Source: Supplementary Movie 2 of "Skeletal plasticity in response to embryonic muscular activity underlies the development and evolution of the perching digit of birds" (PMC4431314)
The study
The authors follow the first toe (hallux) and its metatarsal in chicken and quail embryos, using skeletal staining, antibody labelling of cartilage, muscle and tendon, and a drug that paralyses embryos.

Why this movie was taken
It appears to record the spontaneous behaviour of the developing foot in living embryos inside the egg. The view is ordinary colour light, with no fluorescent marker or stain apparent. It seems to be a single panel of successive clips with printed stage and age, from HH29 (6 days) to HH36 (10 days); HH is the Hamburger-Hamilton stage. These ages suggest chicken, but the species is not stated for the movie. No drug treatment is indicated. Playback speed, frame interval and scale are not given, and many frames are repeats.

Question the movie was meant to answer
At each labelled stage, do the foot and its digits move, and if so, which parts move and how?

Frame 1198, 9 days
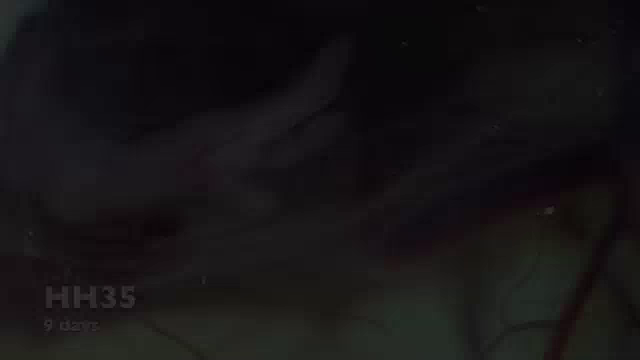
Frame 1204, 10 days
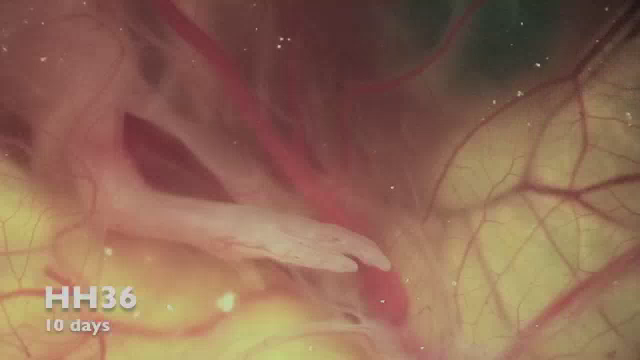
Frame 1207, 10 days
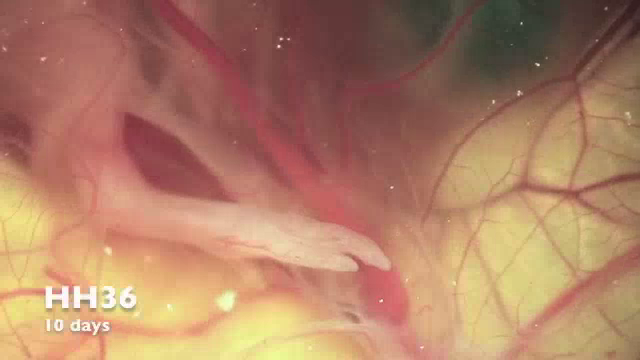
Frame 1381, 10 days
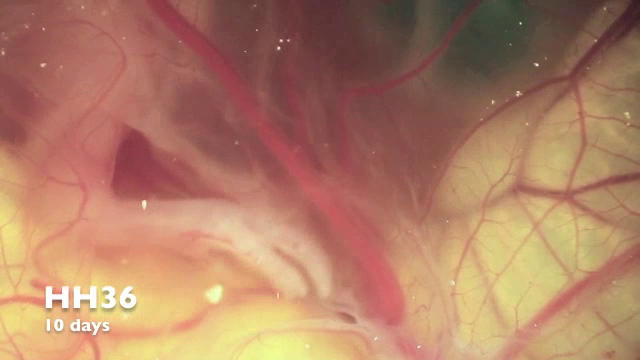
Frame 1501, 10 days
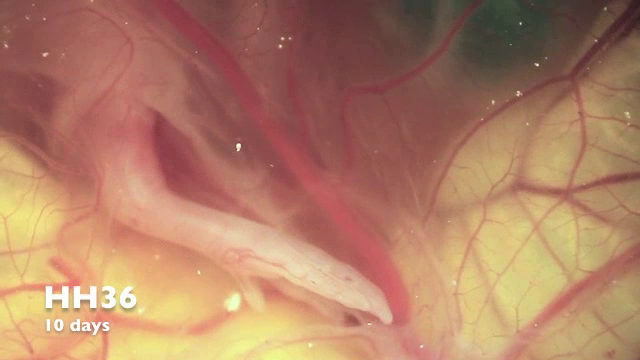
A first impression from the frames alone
Toes curl when the probable ankle closes and straighten when it opens, a pattern that passive mechanics could also produce. Frames: the long toes are straight with the tip slightly raised as the foot drops (1264). They curve down with the foot lifted (1303), bend strongly at their bases with the ankle closed (1381), and are straighter again with the ankle open (1422, 1501). The notes credit toe flexors and extensors, but two passive explanations predict much of this. In adult birds, flexing the ankle can tension toe flexor tendons that cross it and curl the toes. Flexible cartilage toes could also trail behind the foot in amniotic fluid, tips up on descent and down on lifting. Against a fixed tendon linkage, the notes report the toes uncurling while the ankle was still closed. That timing could be elastic recoil after a stroke or separate muscle drive. If tendon coupling already works, ankle movement alone would load toe joints and perhaps the hallux.

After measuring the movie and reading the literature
Embryo toes follow the ankle only loosely
In one 10-day chick embryo the toes curled in all three big ankle closings and straightened in all three openings, but by varying amounts and sometimes without the ankle moving, so neither a fixed tendon link nor fluid drag is enough by itself.

The tests that would decide cause, namely muscle recording, a second camera, and slow ankle movement in a paralysed foot, cannot be run on this file. What follows is kinematics of one foot in one clip.

A day-10 (HH36) chick foot swings in the egg while its long toes curl and straighten. The observation holds: in three of three large ankle closings the toes curled, and in three of three openings they straightened. Curl ranges from -3 to 58 deg with an error near 4 deg, and joint angles covary beyond shuffling (rho -0.68).

The link is loose. Curl changes by 0.3 to 1.2 deg per degree of ankle. In 13 rapid ankle steps, curl moved clearly as predicted in four, opposite in two, and not clearly in seven. Among 230 frame pairs with matched ankle angle, 45 differ in curl by at least three standard deviations. The cleanest case is 1378 to 1399: ankle 84 deg in both, toes fanned and of similar projected length, curl 55 then 33 deg. In the step 1399-1402 the ankle opens 19 deg with no curl change. A fixed tendon link does not predict these.

Drag fares worse. It predicts toe tips up during drops; in eight of eight fast drops the toes pointed down, and slow frames span 44 deg. Lifts show slightly more curl than drops, so a small drag effect remains possible. At HH35 the toes stayed extended in 16 of 16 frames across a range of foot tilts.

I infer toe muscle drive partly independent of the ankle, on top of a loose link. That link could be a muscle synergy or tendons with changing slack. Three results count against confidence: six-of-six agreement fits a slack tendon too; curl correlates with shank direction (0.75), which could reflect posture or viewing angle; and the hallux shortens in projection as toes curl, so roll is present. A published in-ovo study declined kinematic analysis for that reason. Playback rate is unknown, leaving recoil timing untested.

The source paper already reports that digit flexion begins at HH36, citing this movie, whose still appears in its supplement. Its Figures 2, 5 and 6 show fixed tissue and plot no ankle-toe relation. Passive tendon pull can flex toes in dead adult chickens (PMC10724975). What is left as new is a small measurement: toe flexion in this foot is not set by ankle angle alone.

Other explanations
1) Fixed tendon linkage as the sole cause: 0.1. For: 6 of 6 excursions. Against: varying gain; 2 of 13 rapid steps opposite and 7 of 13 with no clear change; 45 of 230 matched-ankle pairs differ by >=3 SD. A slack or tone-dependent linkage contributing: about 0.5, not excluded. 
2) Drag as the sole cause: 0.03. It predicts tips up on drops; in 8 of 8 fast drops toes pointed down, and slow frames span 44 deg. Median curl is 43 on lifts and 37 on drops, in the drag direction, so a small effect is not excluded. 
3) Roll or projection producing much of the signal: 0.2. For: toe fan and hallux length change with pose; shank direction correlates with curl. Against: 26 of the 45 discordant pairs have toe length within 8 px, and 1378/1399 both show fanned toes, 102 vs 106 px. 
4) Elastic recoil as the main cause: 0.07. Curl stays 46-58 deg over 1369-1384 through reversals; playback rate is unknown, so its time course is untested. 
5) Contact with membrane or yolk in low poses: not seen clearly, not excluded.

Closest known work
NEAREST: PMC4431314 (source, opened): reports the same onset of digit flexion at HH36 in the same movie. Left as new: only the ankle-toe angle measurements. 
PMC2700958 (opened, passages): E9 motility has alternating flexor/extensor synergies and joint excursions; calls flexor digitorum profundus 'toe flexor/ankle extensor'; cites Sharp, Ma & Bekoff 1999, 'uncoupling of ankle movements' at E9-13 (not opened). No toe angles in the passages read. 
PMC3516530 (opened, passages): coupled hip, knee and ankle by E9; declined quantitative kinematics without out-of-plane correction. 
PMC10724975 (opened, passages): squeezing dead adult chicken shanks flexes toes through intact flexor tendons; shows passive pull is possible in adults. 
PMC4448815 (opened, passages): avian flexor mechanics; cites Galton & Shepherd 2012, very small flexor-tendon contribution in unstressed perching. 
PMC6158208 (opened, passages): movement sets calcaneal tendon stiffness; no toe kinematics in the passages read.

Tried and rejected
My first reading, that the curl-ankle correlation is no better than chance, is withdrawn: that null (toe direction shuffled, -0.64) tests toes unrelated to the metatarsus in space, not independent joint angles; against the proper curl-shuffled null the covariation is real. 
Digitising error: jitter covariance -9 against -116 observed; snapping agrees. 
1309-1312 as a rise in curl during opening: narrowed to 'no fall', range -2 to 17. 
1249 vs 1378 (same ankle, curl 25 vs 55): not relied on, because the views differ. 
Hallux angle (27 frames) 36-63 deg, rho -0.57 with ankle and 0.43 with curl: shared metatarsal term and changing projection, so no claim about hallux loading. 
HH35 curl vs metatarsal tilt: rho -0.38, p=0.15. 
Segmentation not pursued: membranes and yolk overlap the foot. No freeze or splice seen in kept frames 1213-1501.

